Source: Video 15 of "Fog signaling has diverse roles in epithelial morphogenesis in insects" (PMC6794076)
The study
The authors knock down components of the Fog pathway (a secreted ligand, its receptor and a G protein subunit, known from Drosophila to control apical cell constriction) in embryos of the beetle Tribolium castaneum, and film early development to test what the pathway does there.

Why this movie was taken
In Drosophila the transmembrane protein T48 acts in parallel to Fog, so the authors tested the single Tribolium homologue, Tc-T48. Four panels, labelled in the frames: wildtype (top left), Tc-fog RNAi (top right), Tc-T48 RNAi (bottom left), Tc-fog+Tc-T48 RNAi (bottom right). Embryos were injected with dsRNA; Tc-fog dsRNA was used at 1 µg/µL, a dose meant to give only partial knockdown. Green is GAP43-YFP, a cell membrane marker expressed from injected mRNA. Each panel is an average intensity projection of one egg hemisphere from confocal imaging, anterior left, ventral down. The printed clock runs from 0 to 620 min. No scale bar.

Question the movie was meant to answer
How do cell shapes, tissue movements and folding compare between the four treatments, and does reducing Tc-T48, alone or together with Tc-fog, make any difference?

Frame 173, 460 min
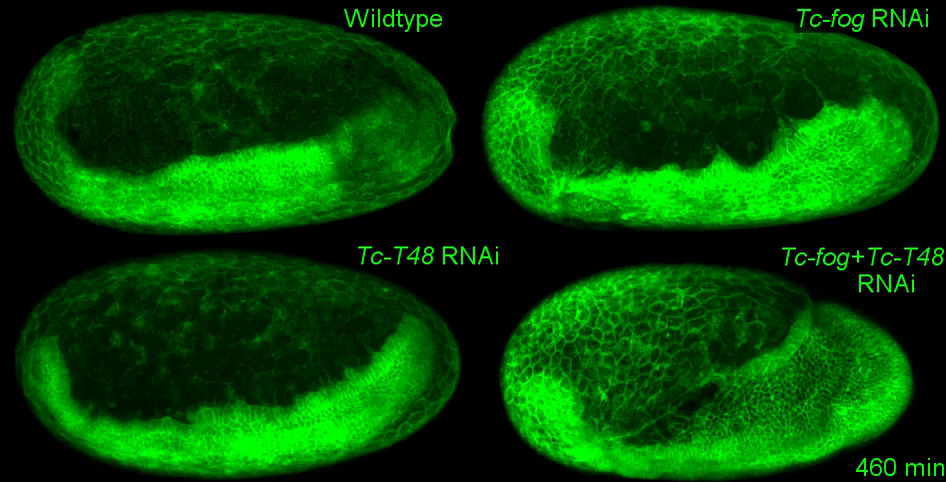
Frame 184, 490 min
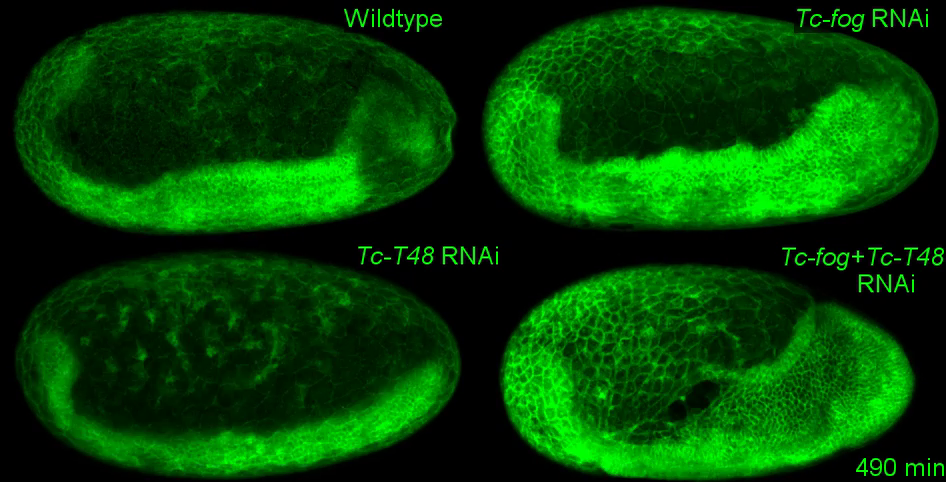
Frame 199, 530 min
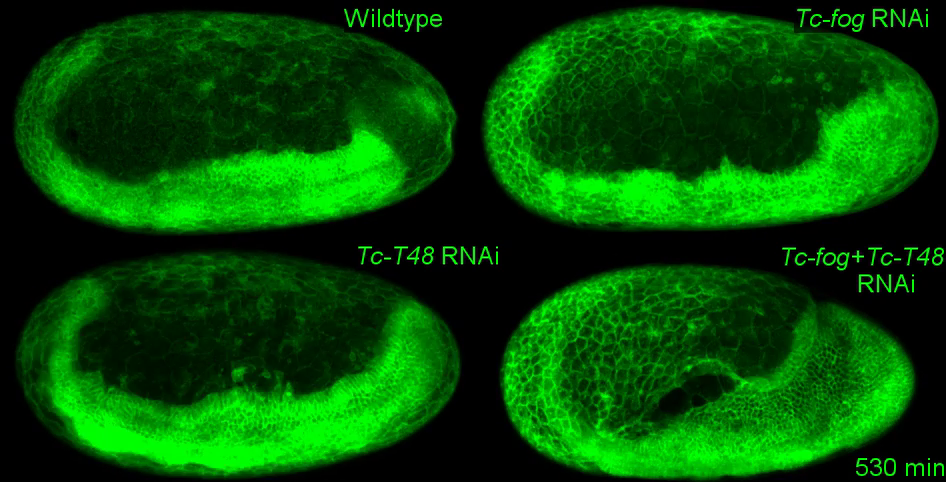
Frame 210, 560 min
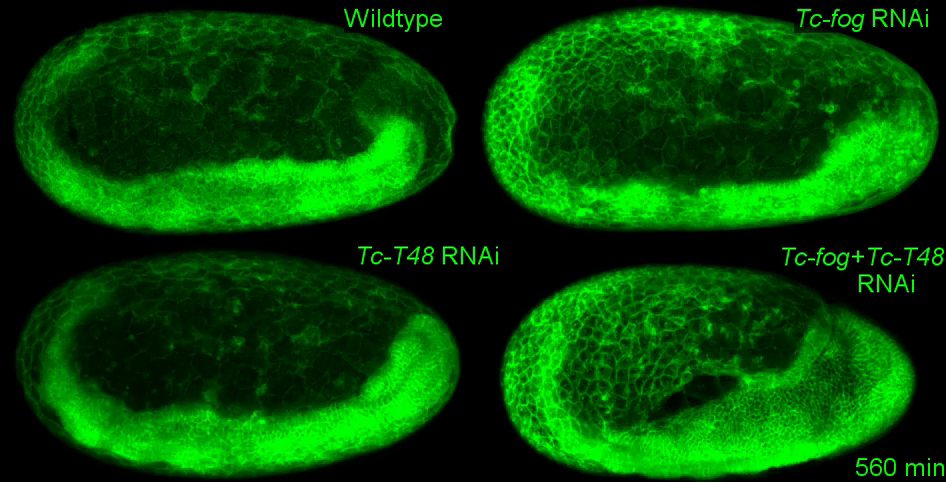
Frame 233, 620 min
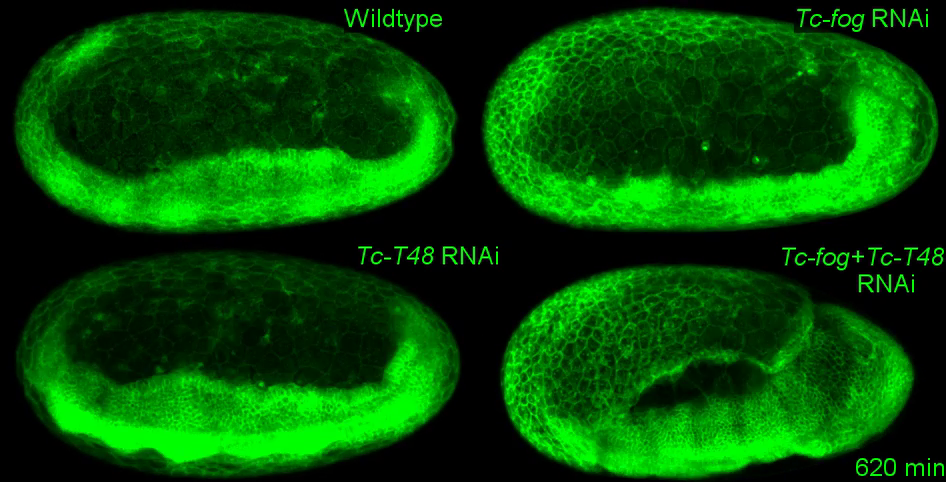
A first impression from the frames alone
An opening at the serosa-rudiment border closes and reopens with tissue surges, ending larger, without healing or running away. Seen: a dark gap appears beside the oblique fold by 460 min. It is squeezed shut at 470 min, reopens by 490 min, nearly closes at 510 min, reopens larger by 530 min and is a broad oval under a thick arched rim at 620 min. The apposed edges never fuse when pressed together, yet the opening does not spread across the whole border. Inference: this looks like a ratcheting separation at a weak tissue junction, in which each recoil undoes contact and the rim may be a stabilised, perhaps contractile, edge. The same border buckles into an overlapping fold dorsally but opens on the flank, so one mismatch may be relieved in two ways. The background does not mention any such separation. A covered pocket under the fold is not excluded.

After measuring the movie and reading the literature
A known border tear opens, shuts and reopens
In one beetle embryo with two genes knocked down, a hole at the border between the outer membrane and the embryo twice disappears or nearly disappears for a single 10-minute image and then opens again; the hole is a defect the authors already report, and what makes it shut and reopen is not established.

Tests that would settle the mechanism cannot be run on this film: there are no depth sections, no actin or myosin signal and one image per 10 min. The one causal test available, surge against gap size, did not support a simple link.

During Tribolium development the serosa spreads over the egg while the germ rudiment condenses ventrally. With Tc-fog and Tc-T48 both reduced, this embryo forms no posterior fold and keeps a long oblique border between the two tissues. The first reader saw a gap there that closes and reopens.

The observation holds in this one embryo, with two closures, each in a single image. Gap area is 273 px at 460 min, 0 at 470, 1012 at 500, 61 at 510, 1076 at 520 and 1832 in the last image; a second segmentation agrees. The panel does not drift and nearby serosa stays sharp. Area also falls twice without closing, so growth is not a steady ratchet.

What lies in the gap is uncertain. It is darker than nearby serosa but above the outside-egg level, and thin lines cross it from 520 min: strands, yolk membranes or very stretched cells. The matching gap in the Tc-fog nuclear movie is nearly free of bright nuclei, which favours a true hole.

Border holes are clear in 2 of 5 other movies, without T48 knockdown. Neither closes and reopens; the Tc-cta hole shrinks by about 42% before its film ends. The weak Tc-fog embryo has none, but Video 14 and the Tc-fog panel here appear to show the same embryo, so this is one negative, not two.

The source paper reports these holes in its text, labels a lateral rupture in Figure 2 supplement 3 and scores serosal rupture in 96% of 111 Tc-fog embryos in supplement 4. No passage read describes a rupture in Video 15 or its reopening.

Germband and yolk pulsation is known, and back-and-forth flow occurs in all four panels. But of four anterior surges after the gap appears, two accompany closure and two widening, the strongest among the latter. Correlations are weak, r from -0.12 to -0.46, none below p=0.05. An average projection cannot tell pressed edges from tissue sliding over an open hole, so 'the edges never fuse' and 'contractile rim' are untested.

I conclude: a known rupture (about 75%), perhaps moved by known pulsation (about 50%). What remains new is a small, single-embryo detail.

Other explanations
1. Covered, not closed (about 45% for the two minima; a version of the best explanation): tissue slides over a hole that stays open. For: average projection, no depth; each minimum lasts one image. Against: no clear extra-bright overlap ridge. Not separable here.
2. Thin continuous epithelium (about 20%): over-stretched cells line the dark area. For: lattice-like lines from 520 min, signal above the outside-egg level. Against: interior about half the grey level of nearby dark serosa; the corresponding gap in Video 1 is nearly free of bright nuclei, judged by distance from nuclei and not counted. The lines may instead be strands or deeper yolk membranes.
3. Ratcheting adhesive failure with contractile rim (about 10%). For: largest area is the last. Against: area falls twice without closing; no myosin, actin or cutting data in this embryo; a bright rim is also expected of a folded edge.
4. Drift, defocus, bleaching or encoding (under 3%): checks speak against. Tissue rolling within the shell is only partly addressed (under 10%).
5. T48-specific effect (under 10%): the partial Tc-fog panel has no such gap, but that single embryo folds and closes its serosal window, and border holes occur without T48 RNAi.

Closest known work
Nearest: PMC6794076 (source, opened by passages and two figures): same kind of hole, border and pathway, 96% of scored Tc-fog embryos. Left as new: only the repeated closing and reopening, in one double-knockdown embryo.
PMC6047830 (opened by passages): pulsatile germband and yolk movements in Tribolium from serosal window closure on; no holes in passages read.
PMC12538966 (opened by passages): rhythmic contraction waves in Tribolium extraembryonic membranes, but late, before normal rupture.
PMC4786423 (opened by passages): amnion and serosa repeatedly detach and reattach as whole sheets, not a tear at their border.
PMC7645651 (opened by passages): serosal window closure by tissue fluidisation; word search for rupture, hole or tear gave no such case.
PMC10803605 (abstract in search only, not opened): loss of integrins and tissue endurance in Drosophila dorsal closure.

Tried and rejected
Correlation of gap change with fold area r=-0.85: box overlapped the gap; with a separate box r=-0.42, p=0.09.
Head-lobe position as surge marker: hit the edge of its box; head-box brightness gave r=0.09.
Phase correlation on sub-windows: locked to the stationary frame in most windows; used only to check drift.
Thresholds 30 and 40 in Video 7 found no hole because its background is brighter; threshold 60 was used, so areas are not comparable between movies.
Dark area in Video 1: noisy; the drop at 840 min is a segmentation failure.
Stepwise ratchet: rejected, area falls twice without closing.
Video 14 as an independent negative: withdrawn, it appears to be the same embryo as the Tc-fog panel.
Search for Benton et al. 2013: not found, not read.

